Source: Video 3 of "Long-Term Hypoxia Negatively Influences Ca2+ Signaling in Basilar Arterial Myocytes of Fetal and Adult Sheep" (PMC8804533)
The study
The authors image calcium signals in smooth muscle cells (myocytes) of basilar arteries from near-term fetal and adult sheep kept at low altitude or at 3,801 m for over 100 days. They record in normal bath solution and in 30 mM potassium, which depolarizes the cells.

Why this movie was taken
It is an example recording for describing the calcium signals seen in these myocytes. A strip of artery is pinned open and viewed en face by confocal microscopy, focused just below the internal elastic lamina (optical depth about 5.4 µm). Cells are loaded with the dye Fluo-4 (greyscale, brighter when cytosolic calcium rises). The myocytes are spindle-shaped and lie close together. It is a single panel; the file opens with a university logo card. The arrow marks a region of interest. The age, altitude group and bath solution are not stated for this movie. Recordings were 300 frames over 234 s, about 0.78 s per frame; no clock is printed, and playback timing in the file is unsure. Scale bar 10 µm.

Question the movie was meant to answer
How does calcium behave over time in individual myocytes of the artery wall, especially at the arrow, and how far does any change extend?

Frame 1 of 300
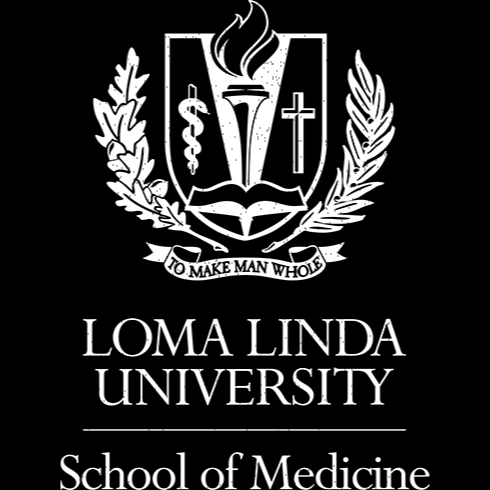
The myocytes of the basilar artery wall set the vessel's diameter and so the blood supply to the brainstem, and calcium is their main switch for contraction. In arterial smooth muscle generally, depolarization opens L-type channels in the plasma membrane, while ryanodine and IP3 receptors release calcium from the sarcoplasmic reticulum. Calcium bound to calmodulin activates myosin light chain kinase, and pumps then return calcium to the store or out of the cell.

The spatial form of the signal matters. A brief local spark can open nearby BK potassium channels and favour relaxation, whereas a wave or whole-cell rise engages more of the contractile machinery. Gap junctions may let neighbouring cells act together, although closely packed cells can also fire independently. Fluo-4 will report cytosolic calcium in myocytes just beneath the internal elastic lamina, showing whether a rise at the arrow stays local, travels along one cell or crosses into others. At about 0.78 s per frame, a spark lasting tens of milliseconds would be poorly resolved, while slower waves should be followed.

The myocytes' state is still unknown: this frame is only the university title card, so it gives no resting calcium level or baseline.

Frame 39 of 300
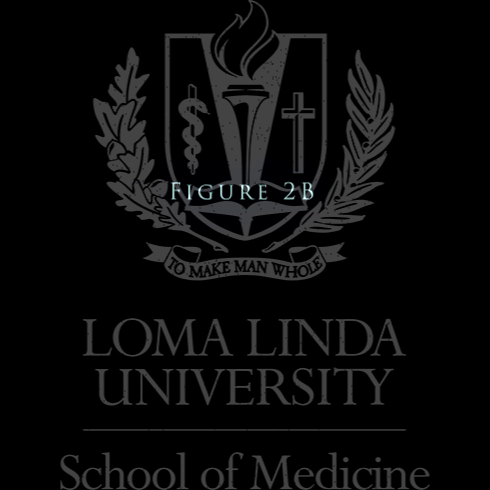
The myocytes have still not appeared, so nothing can yet be said about their resting calcium or activity. The university card is only fading into a title reading "Figure 2B", and this dimming is an editing transition, not a fall in Fluo-4 signal. The title ties the recording to a figure panel but does not give the animal's age, altitude group or bath potassium, so whether these cells are depolarized remains open.

One caution on my earlier timing: because title cards fill at least the first 39 frames, the file's frames cannot be matched one-to-one with the 300 acquired images. The 0.78 s interval describes the original recording, and I would not use it to work out the speed or duration of a calcium event from these frame numbers.

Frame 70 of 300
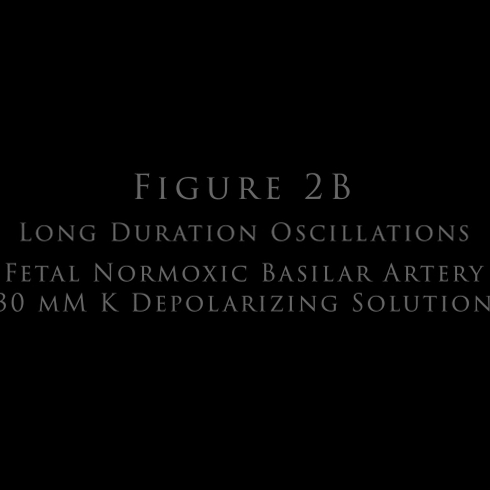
The myocytes are now identified, though still unseen: the title card says they come from a fetal, normoxic (low-altitude) basilar artery bathed in 30 mM potassium, so my earlier remark that the card gives no age, altitude group or bath solution no longer holds.

Raising outside potassium to 30 mM should move the potassium equilibrium potential to roughly −40 mV and depolarize the cells. In arterial myocytes generally, a small fraction of L-type channels stays open at such voltages, giving steady calcium entry that can also load the sarcoplasmic reticulum. It also weakens the hyperpolarizing brake that spark-activated BK channels can apply.

The card calls the activity "long duration oscillations", the authors' label rather than something yet shown. If it holds, calcium at the arrow should rise and fall slowly and repeatedly, probably through alternating entry or release and pump-driven removal. Because every cell shares the same bath, simultaneous rises alone would not prove gap-junction coupling.

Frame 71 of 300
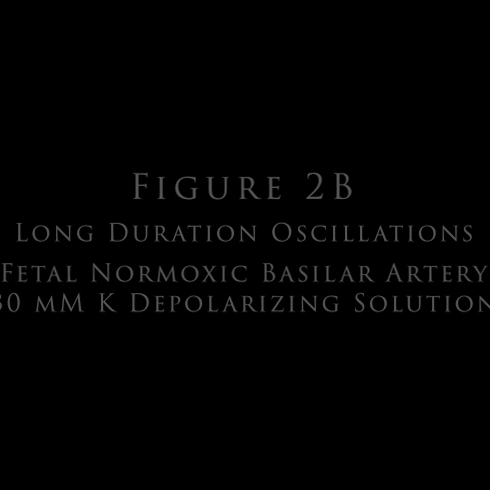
The fetal myocytes are still out of view, so this interval says nothing about their calcium: only the title card dims further, an editing fade rather than a fall in Fluo-4 signal.

The recording may well begin with the cells already in 30 mM potassium, since the card names no switch of solution. If so, the first tissue image would show depolarized myocytes, probably with some already partway through a calcium cycle, and could not serve as an unstimulated baseline. Each cell would have to be judged against its own later troughs. If the tissue also fades in, a brightening shared by the whole field at that point should not be read as a synchronous calcium rise.

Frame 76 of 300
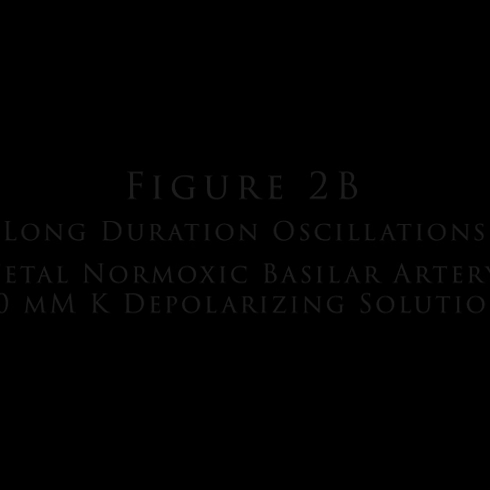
The fetal myocytes have still not come into view, so this interval shows nothing of their calcium. The title card is almost gone, and its loss of light is an editing fade, not calcium being cleared.

When the cells appear, the shape of each rise should hint at its source. In arterial myocytes generally, release from the sarcoplasmic reticulum often starts at one site and spreads along the cell as ryanodine or IP3 receptors recruit their neighbours, whereas entry through L-type channels tends to raise calcium along the whole cell together, because the membrane depolarizes almost uniformly. The distinction has a limit here: a wave moving at tens of micrometres per second could cross much of a cell within one or two acquired images, so a rise that looks uniform would not rule out store release.

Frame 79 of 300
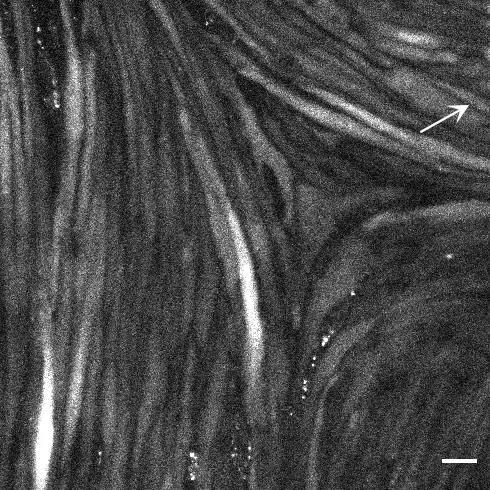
The depolarized fetal myocytes are now in view, and they do not share one calcium level despite sharing one bath. Two spindle-shaped cells in the long bundle opposite the arrow glow far above their immediate neighbours, one over roughly 50 µm of its length, and a few others are moderately bright. Most, including the cell at the arrow tip, are near the dim background.

Such a mosaic would fit cells cycling independently, each caught at a different phase, with high calcium not passing freely to its neighbours. A single image cannot prove that, because uneven Fluo-4 loading or a cell's depth in the focal plane would look similar; the tapering brightness along the brightest cells could be a wave front or a cell leaving the plane. Only rises and falls within the same cell will settle it.

The bundles run in different directions and curve past one another, so the cells' force is probably not all directed around the vessel here. The small bright specks are probably trapped dye or debris, not sparks.

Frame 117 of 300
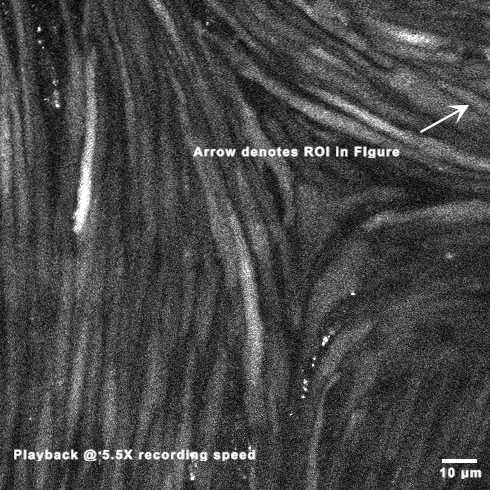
The fetal myocytes are cycling calcium independently: two cells clear it while a third raises it. The brightest cell holds its high level, then falls to near background. The other bright cell, in the middle of the long bundle, declines more gradually and is still moderately bright. These changes, with neighbours steady and in place, rule out uneven Fluo-4 loading or focal drift as the explanation for those cells. SERCA and plasma-membrane calcium pumps are probably doing the clearing.

Meanwhile, a roughly 50 µm myocyte higher in the bundle brightens first faintly, then strongly, most of all toward one tapered end. That end passes half of its rise first and the middle of the cell about three images later, so a slow wave is moving along the cell. Such an order points to store release starting near the tip and recruiting receptors onward, though depolarization-driven entry could still feed it. The rise stops sharply at the cell's tip and spares its flanking neighbours, so calcium is not visibly spreading between cells.

The arrowed cell stays dim. Regularly repeated frames leave seven different images in every ten; if each is an acquired image at 0.78 s, ten frames here are about 5.5 s of real time.

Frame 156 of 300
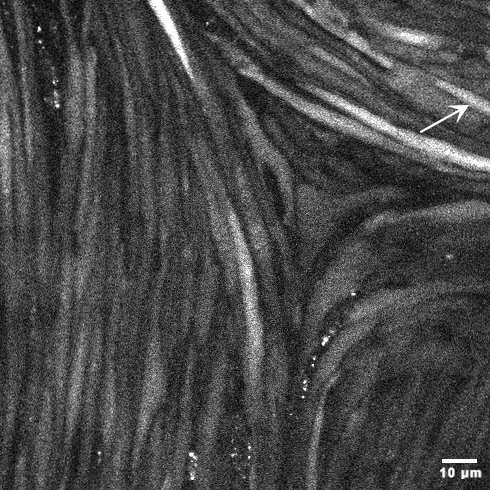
The arrowed myocyte has now entered its own calcium rise: it brightens early in this interval and is still high at the end, a sustained plateau rather than a spark. A stretch lying in line with it, beyond a plump overlapping cell, rises within one image of it, and a fainter rise links the two beneath the overlap. They are therefore probably one slender cell rising along at least 45 µm. With no visible lag, this looks unlike the slow wave seen before; membrane-wide L-type entry would produce it, although a wave crossing in under a second would look the same.

The earlier bright myocyte completes its cycle. Its dimmer end catches up about 5 s after the tip where the rise began, a wave of roughly 9 µm per second if every image is shown. Calcium then falls almost together along the whole length, as pumps acting everywhere would cause. As it clears, a tapered myocyte higher in the long bundle rises steeply, confined within its outline, and a cell in the curved bundle brightens more modestly.

A thin cell flanking the arrowed one rises at almost the same time but then loses most of its calcium, and one cell of a parallel pair intensifies later. That near-simultaneous start leaves room for weak local coupling, so full independence was too strong a claim. Yet the two quickly part, and common depolarization with chance timing would also explain it.

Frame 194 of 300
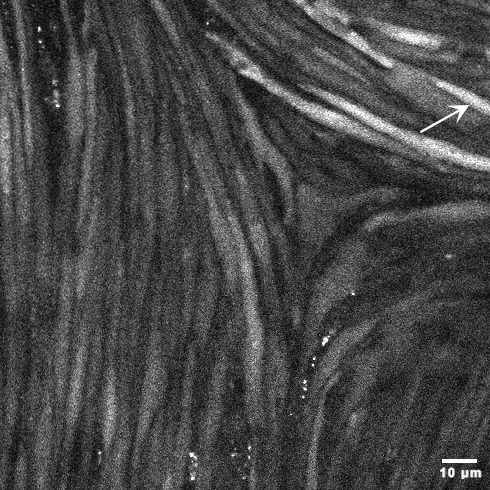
The fetal myocytes now show true oscillation: the middle cell of the long bundle, which was bright at the outset and then partly cleared its calcium, fires a second time. Its rise strengthens first in the mid-body, then reaches the upper taper before calcium falls along the cell, a transient of about 10 s at half height if every acquired image is shown. This supports repeated store release and SERCA refilling, with L-type entry in high potassium probably sustaining the cycle. It peaks while the cell farther up the bundle is clearing, so a shared depolarizing bath does not hold them in phase.

The arrowed myocyte does not simply hold its level. Its calcium sags in the far stretch, then steps up in both visible stretches at about the same time, as if a fresh pulse of entry or release were added to the plateau. Between it and the parallel pair, another cell rises along its whole visible length at once and has lost more than half of that rise by the end, about 14 s at half height and flanked by cells that stay high. Within the pair, one cell stays high while its neighbour dips, then brightens again, most at its far tip. That weakens the case for coupling near the arrow: different durations side by side suggest each cell's own balance of entry, release and pumping sets its timing.

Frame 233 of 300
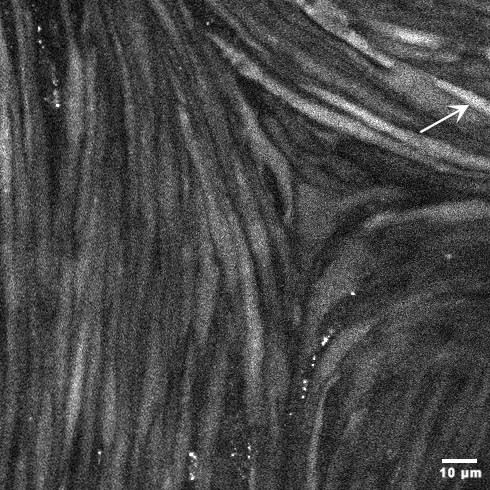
The arrowed myocyte still holds its calcium plateau, drifting down only slightly along its visible length, so in 30 mM potassium its influx or release still roughly matches removal. Its neighbours do not share that balance. The parallel pair gives up its rises, and by the end both cells are back near the levels they had when the tissue first appeared. They still look fairly bright, but that is their own starting level, so it need not mean that entry keeps them activated; dye content or depth could set it.

In the curved bundle below, a short stretch of one myocyte, only several micrometres long, lights up early and soon fades. Later, a slender cell at the far edge of the long bundle flares along roughly 20 µm, after a fainter rise farther up what may be the same cell, and clears within about ten seconds if every acquired image is shown. Release from the sarcoplasmic reticulum is the likelier source of such confined rises, perhaps as a short wave, though part of each cell may lie out of focus. A nearby myocyte in the long bundle rises more slowly and is still elevated. None of these rises visibly enters its flanking neighbours, so long and short signals coexist under one depolarizing bath.

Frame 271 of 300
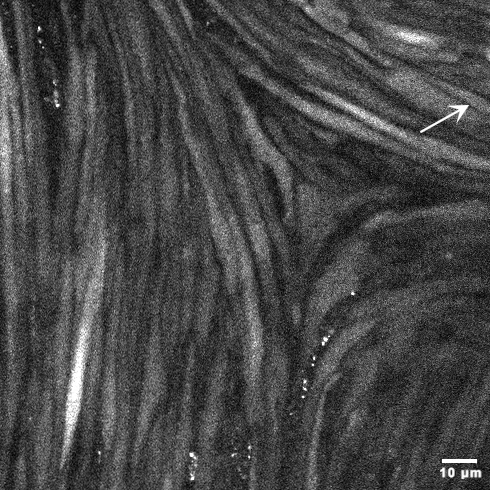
The arrowed myocyte finally ends its long plateau: its calcium stays high for roughly the first half of this interval, then falls to near background. One long rise and fall is now visible, lasting about 70 s at half height if every acquired image is shown, although repetition at the arrow is not. That exceeds the 6–40 s range the same group calls medium duration in fetal sheep cerebral arteries (PMC11573761) and fits the card's label. In constant 30 mM potassium, the fall probably means entry or release weakened, perhaps through channel inactivation or store depletion, letting the pumps win. The stretch in line with the arrow, beyond the overlapping cell, dims together with it, again as expected if both belong to one cell. The parallel pair dims only slightly further, and a short bright cell beyond the arrow stays high.

Low in the long bundle, another myocyte builds calcium progressively to a very strong level. The rise leads in its lower part, about 20 µm from the tip, fills that end, and then advances steadily toward mid-bundle until about 60 µm is bright. The delay grows smoothly with distance, at roughly 4–5 µm per second on the same time base. That suggests slow recruitment of store release along one cell, supported by L-type entry, although an overlapping cell in the upper part is not excluded. The flanking cells do not follow.

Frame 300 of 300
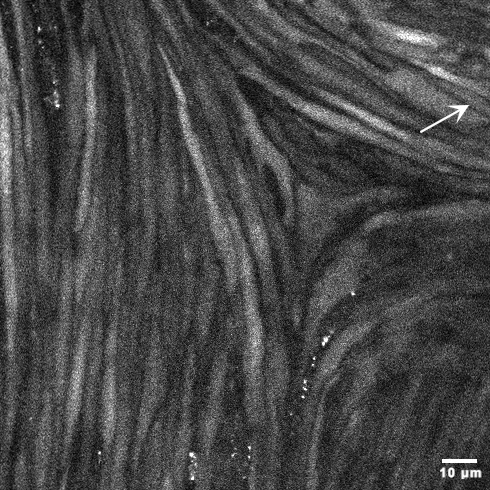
The fetal myocytes are still handing calcium on and off independently as the recording ends. The strongly active cell low in the long bundle clears gradually: its upper, last-recruited stretch fades first, while the lower part where the rise led stays high longest and is still faintly elevated. Removal by pumps probably outpaces a waning release, which persists longest near the start site, although an overlapping cell could still account for the upper part.

Late in the interval, a slender myocyte farther along begins a new rise, clearest at its upper taper and then along some 50 µm, as a wave of store release would produce. The cell that earlier carried a wave from its tip also brightens again, modestly, along its length, so a second long-bundle cell now repeats.

The thin cell that brightens beside the arrow tip is the flanking neighbour that rose with the arrowed myocyte before. This is that neighbour's second rise, and the arrowed cell stays at its low level throughout. The two cells therefore started together once but not twice, which favours chance timing over strong coupling. The parallel pair dims further, to about or below its starting level. Flanking cells again fail to follow, so changes mostly extend along single cells, without excluding weak coupling.

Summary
The basilar artery's myocytes use cytosolic calcium to set contraction. Here fetal, normoxic cells sit in 30 mM potassium (card, frame 70), which should depolarize them and favour L-type calcium entry. Release from and refilling of the sarcoplasmic reticulum probably shape the cycles, but no blocker tests this. In fetal sheep middle cerebral arteries in the same solution, ryanodine reduced such oscillations (PMC11573761).

When tissue appears (frame 79), a few myocytes are high in calcium and most are low. By frame 117 two bright cells have lowered their calcium while another raises it as a wave from its tip. The arrowed myocyte rises near frame 127, steps higher near 174 and falls near 253. Between 156 and 194 a cell in the long bundle fires a second time, while a cell near the arrow rises and loses over half its rise. Late on, one long-bundle cell builds and clears a strong rise (frames 233–300), and others start new ones (271–300). Seven of every ten file frames are different images. If these are all the acquired images, the tissue part covers about 122 s, roughly half of the recording.

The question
Largely answered. Individual myocytes raise and lower calcium on their own schedules, most for about 10–20 s and the arrowed one for about 70 s at half height (on that time base). The arrowed cell rises within one image along at least 45 µm, counting a stretch in line with it that passes under an overlapping cell. Its rise is seen only once. The thin cell bright beside it at frame 300 is a flanking neighbour that also rose near frame 124, when the arrowed cell did; the second time the arrowed cell did not follow. Repeats are also seen in long-bundle cells, including some at its far edge. Rises mostly extend along one cell, up to roughly 50–60 µm, and spare flanking cells (117, 300). The one shared start leaves weak coupling possible. The movie cannot identify calcium sources or compare age, altitude or solution.

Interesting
1. Rises take two forms. Two cells carry slow waves, about 9 and 4–5 µm per second, one from its tip (frames 113–121) and one from about 20 µm inside its end (246–263). The arrowed cell rises almost uniformly (126–127). Slow waves fit store release recruiting along the cell, and the uniform rise fits membrane-wide entry. The difference in spread is clear, its cause a guess. Faster imaging with ryanodine, IP3 receptor block and nifedipine would test it.

2. Brief and sustained events occur side by side. The arrowed cell and its flanking neighbour start within about 2 s of each other, yet the neighbour's rise lasts about 14 s and the arrowed cell's about 70 s. Cells may differ in L-type current, store content or pumping, perhaps reflecting uneven fetal maturation. The difference is clear, its cause a guess. Adding nifedipine or SERCA block, then staining the same cells for channels and pumps, would test it. A gap-junction blocker would show whether coupling affects timing.

3. The tissue shifts by less than 0.1 µm overall through large calcium changes, and cells keep their outlines. Pinning may make contraction nearly isometric, or too few cells may be active together to move the wall. Confidence is high for little movement, low for the reason. Simultaneous force and calcium recording, or imaging a pressurized artery, would separate these.

